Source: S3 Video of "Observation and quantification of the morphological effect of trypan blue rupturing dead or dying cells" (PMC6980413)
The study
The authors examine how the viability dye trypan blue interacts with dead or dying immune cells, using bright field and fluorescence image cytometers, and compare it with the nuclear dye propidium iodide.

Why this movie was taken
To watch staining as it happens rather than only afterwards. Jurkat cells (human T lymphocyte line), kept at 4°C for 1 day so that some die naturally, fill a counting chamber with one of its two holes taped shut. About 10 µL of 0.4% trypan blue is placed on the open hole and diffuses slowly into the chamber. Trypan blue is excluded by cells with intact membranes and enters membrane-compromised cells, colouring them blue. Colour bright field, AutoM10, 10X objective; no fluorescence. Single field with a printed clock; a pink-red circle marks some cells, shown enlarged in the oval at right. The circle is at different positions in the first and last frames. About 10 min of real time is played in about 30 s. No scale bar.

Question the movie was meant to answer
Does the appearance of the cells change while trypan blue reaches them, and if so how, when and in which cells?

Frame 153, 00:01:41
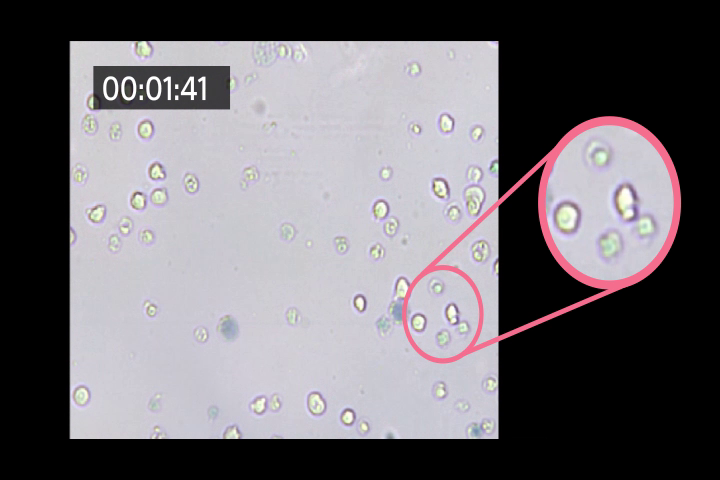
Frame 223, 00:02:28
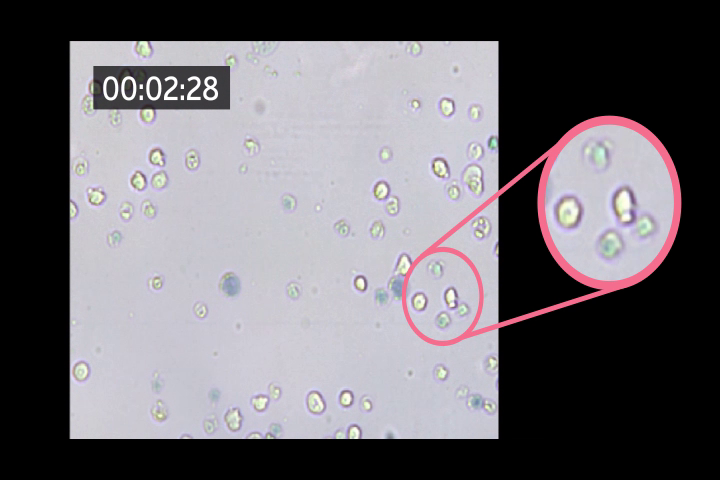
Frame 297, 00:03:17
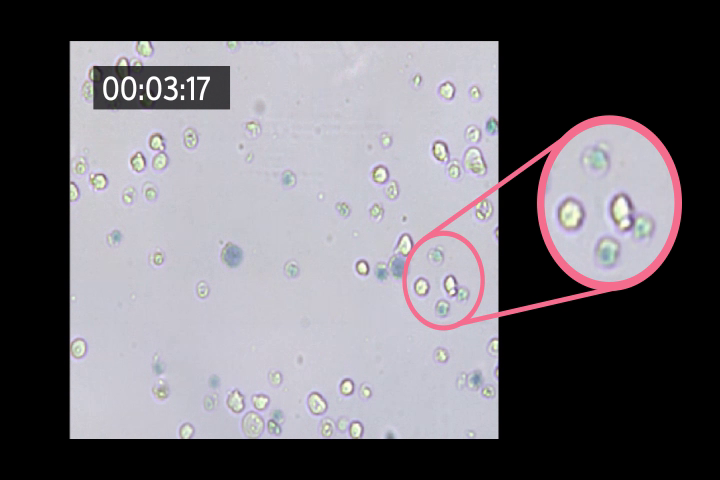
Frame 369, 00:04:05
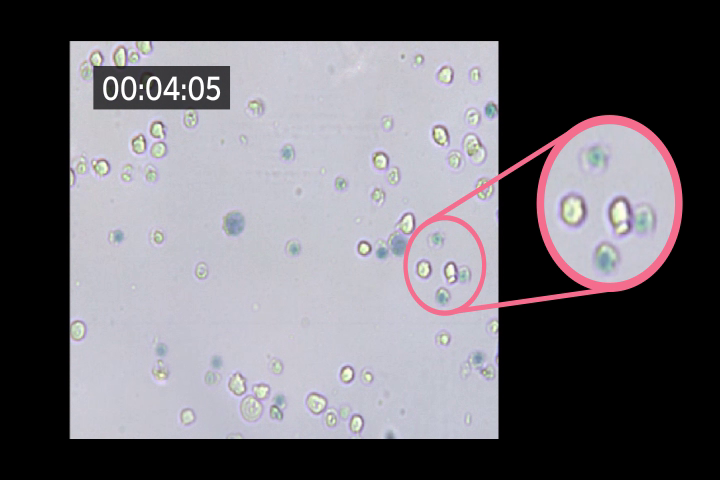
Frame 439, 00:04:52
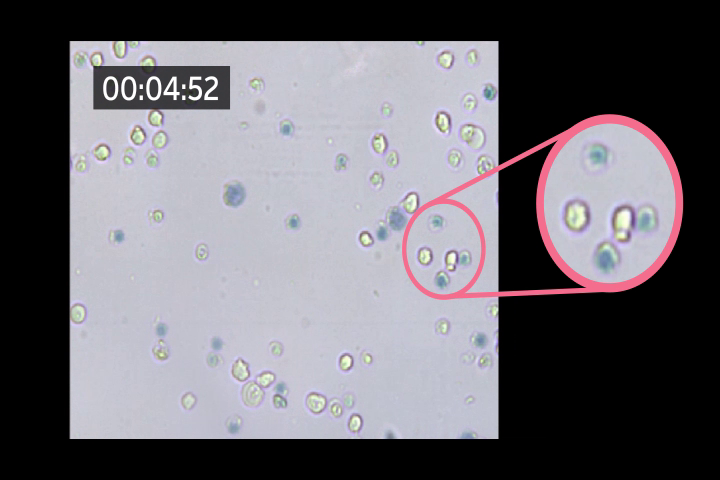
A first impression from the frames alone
Stained cells pass from green-teal to pure blue, which may separate dye entry from loss of refractility. The small leaky cells first look teal (01:41-04:05) and only later the same blue as the broad bodies (clearly by 07:00-08:25). Unstained refractile cells look yellow-green here, so teal may be blue absorption on top of a still refractile, lens-like body, and the shift to blue may mark loss of that refractility. Hue would then be a label-free second clock, reporting structural breakdown separately from dye load. Alternatives are a spectral shift when the dye binds protein, differently coloured dye components arriving at different times, or simply more dye masking the yellow-green.

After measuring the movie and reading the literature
Teal-to-blue shift is mostly colour mixing
All 11 dying cells followed became bluer as dye built up, mostly as expected from blue dye covering a bright yellow-green cell image, and 3 of 3 heat-killed cells that did not burst did the same, so hue is not a reliable second clock of cell breakdown.

First, what cannot be tested: three broad colour channels cannot separate lensing from a change in dye spectrum, and there are no phase, narrow-band or focus-controlled data. The colour change is seen; its cause is inferred.

In S3, 11 of 11 small stained Jurkat cells that I followed became bluer, one of them only slightly. Red light is absorbed first, while the centre is still brighter than background in green; green absorption catches up later.

Unstained cells here have a bright yellow-green centre. A little blue over it gives teal; more dye hides it. Averaged over the whole cell, colour changes less in the circled cells (right cell 0.57-0.67 after one minute), although it still rises in field cells such as s47 (0.65 to 0.78). Broad bodies lacking the bright centre are blue even when pale, in 7 of 9. So the first reader was right that teal needs more than a given amount of dye. With the green excess simply held constant, added dye predicts 53-65% of the shift in 6 of 7 S3 cells and all of it in the seventh.

The rest, 35-47% in those six, needs the excess to fade. It lags dye by 52-108 s in 5 of 7 cells, by 152 s in one, and leads by 20 s in another. Is that a clock of breakdown? Three of three heat-killed cells in S6 turn bluer as well, and the paper reports that such cells do not rupture or expand. Added dye predicts 70-97% of their shift. I also checked the bright halo as a separate sign of refractility. It is strong in unstained cells, weak in broad bodies and near zero in empty background, so it can detect loss. Yet in 3 of 3 S3 cells whose green excess fades, the halo does not weaken over the same period, nor in heat-killed hkBean. In s47 the halo did weaken, but before the blue shift. In S4, bodies without trypan blue also turn greener, so drift contributes.

S1 repeats the sequence by eye in one cell; S2 and S5 are not testable.

The paper displays the colours in S3 Fig without comment in the text I read; its intensity plots (Fig 7) do not address hue. The nearest opened study, PMC8769294, uses one 610 nm band and so avoids the problem.

Verdict, for these cells only: the observation is sound, its optical half probably right, and hue as a second clock not supported. Spectral change on dye binding remains possible.

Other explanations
1. Hue as a separate clock of structural breakdown (first reader). For: offset fading tends to follow dye entry; broad bodies are blue at low dye and have weaker halos. Against: 3 of 3 unruptured heat-killed cells shift too. Halo test, now with controls: blue-channel halo is -0.092 to -0.146 in 4 unstained cells, -0.053 to -0.077 in 5 late small stained cells, -0.017 to -0.059 in 7 broad bodies and -0.012 to -0.019 in 4 empty spots, so it can detect loss. Yet in 3 of 3 S3 cells whose offset fades after 130 s the halo does not weaken (s47 -0.050 to -0.053, s222 -0.050 to -0.080, s309 -0.067 to -0.061, within scatter), nor in hkBean (-0.133 to -0.154). Halo in s47 did weaken earlier, -0.076 to -0.050, before its blue shift. Rho of offset with halo: -0.42, -0.80, 0.00, +0.22. Probability 0.08.
2. Spectral shift on binding or crowding. For: not excludable in RGB; background dye G/R about 0.8 (0.099/0.123) is above that of stained cells; footprint ratio rises in some cells. Against: near-steady footprint in circled lower and right cells after 60 s. 0.12.
3. Dye components arriving separately. Against: broad body b155 was blue at frame 1 (G/R 0.81) while neighbours went teal later. 0.02.
4. Focus or camera drift alone. For: S4 median G-R +0.010 to -0.048 without trypan blue (20 to 9 cells). Against: S3 unstained G-0.75R stays within about ±0.01 (35 to 21 cells). A contributor; 0.03.

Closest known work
Nearest: PMC8769294 (opened by keyword), absorbance microscopy of trypan blue at one 610 nm band; it says monochromatic light is needed because absorbance varies with wavelength. Same: cell dye treated as absorbance. Differs: single band, no hue over time. PMC6980413 (source, opened): displays the colours, does not analyse them. PMC5937594 (opened by keyword): trypan blue peak 600 nm, 62% bound to plasma protein; bears on the binding rival only. PMC9325748 (search opening only): refractive index by holography as a viability test. Left as new: only the measurement that hue moves with dye over an existing bright centre and shifts in unruptured cells too. Searches found no hue clock; they cover titles and abstracts only.

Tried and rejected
First automatic tracking of the oval jumped between cells in three of five, discarded. One run returned nothing and was rewritten. First S4 unstained count picked up the pink circle (G-0.75R about 0.5) and was redone with a mask. Hue as a pure function of dye amount: rejected by pale blue broad bodies. Hue follows halo: rejected after adding positive and empty controls. Control track 'live85,168' jumped late (R 0.57) and was not used after 500 s. S6 unstained counts (1-8 cells) too few to use.

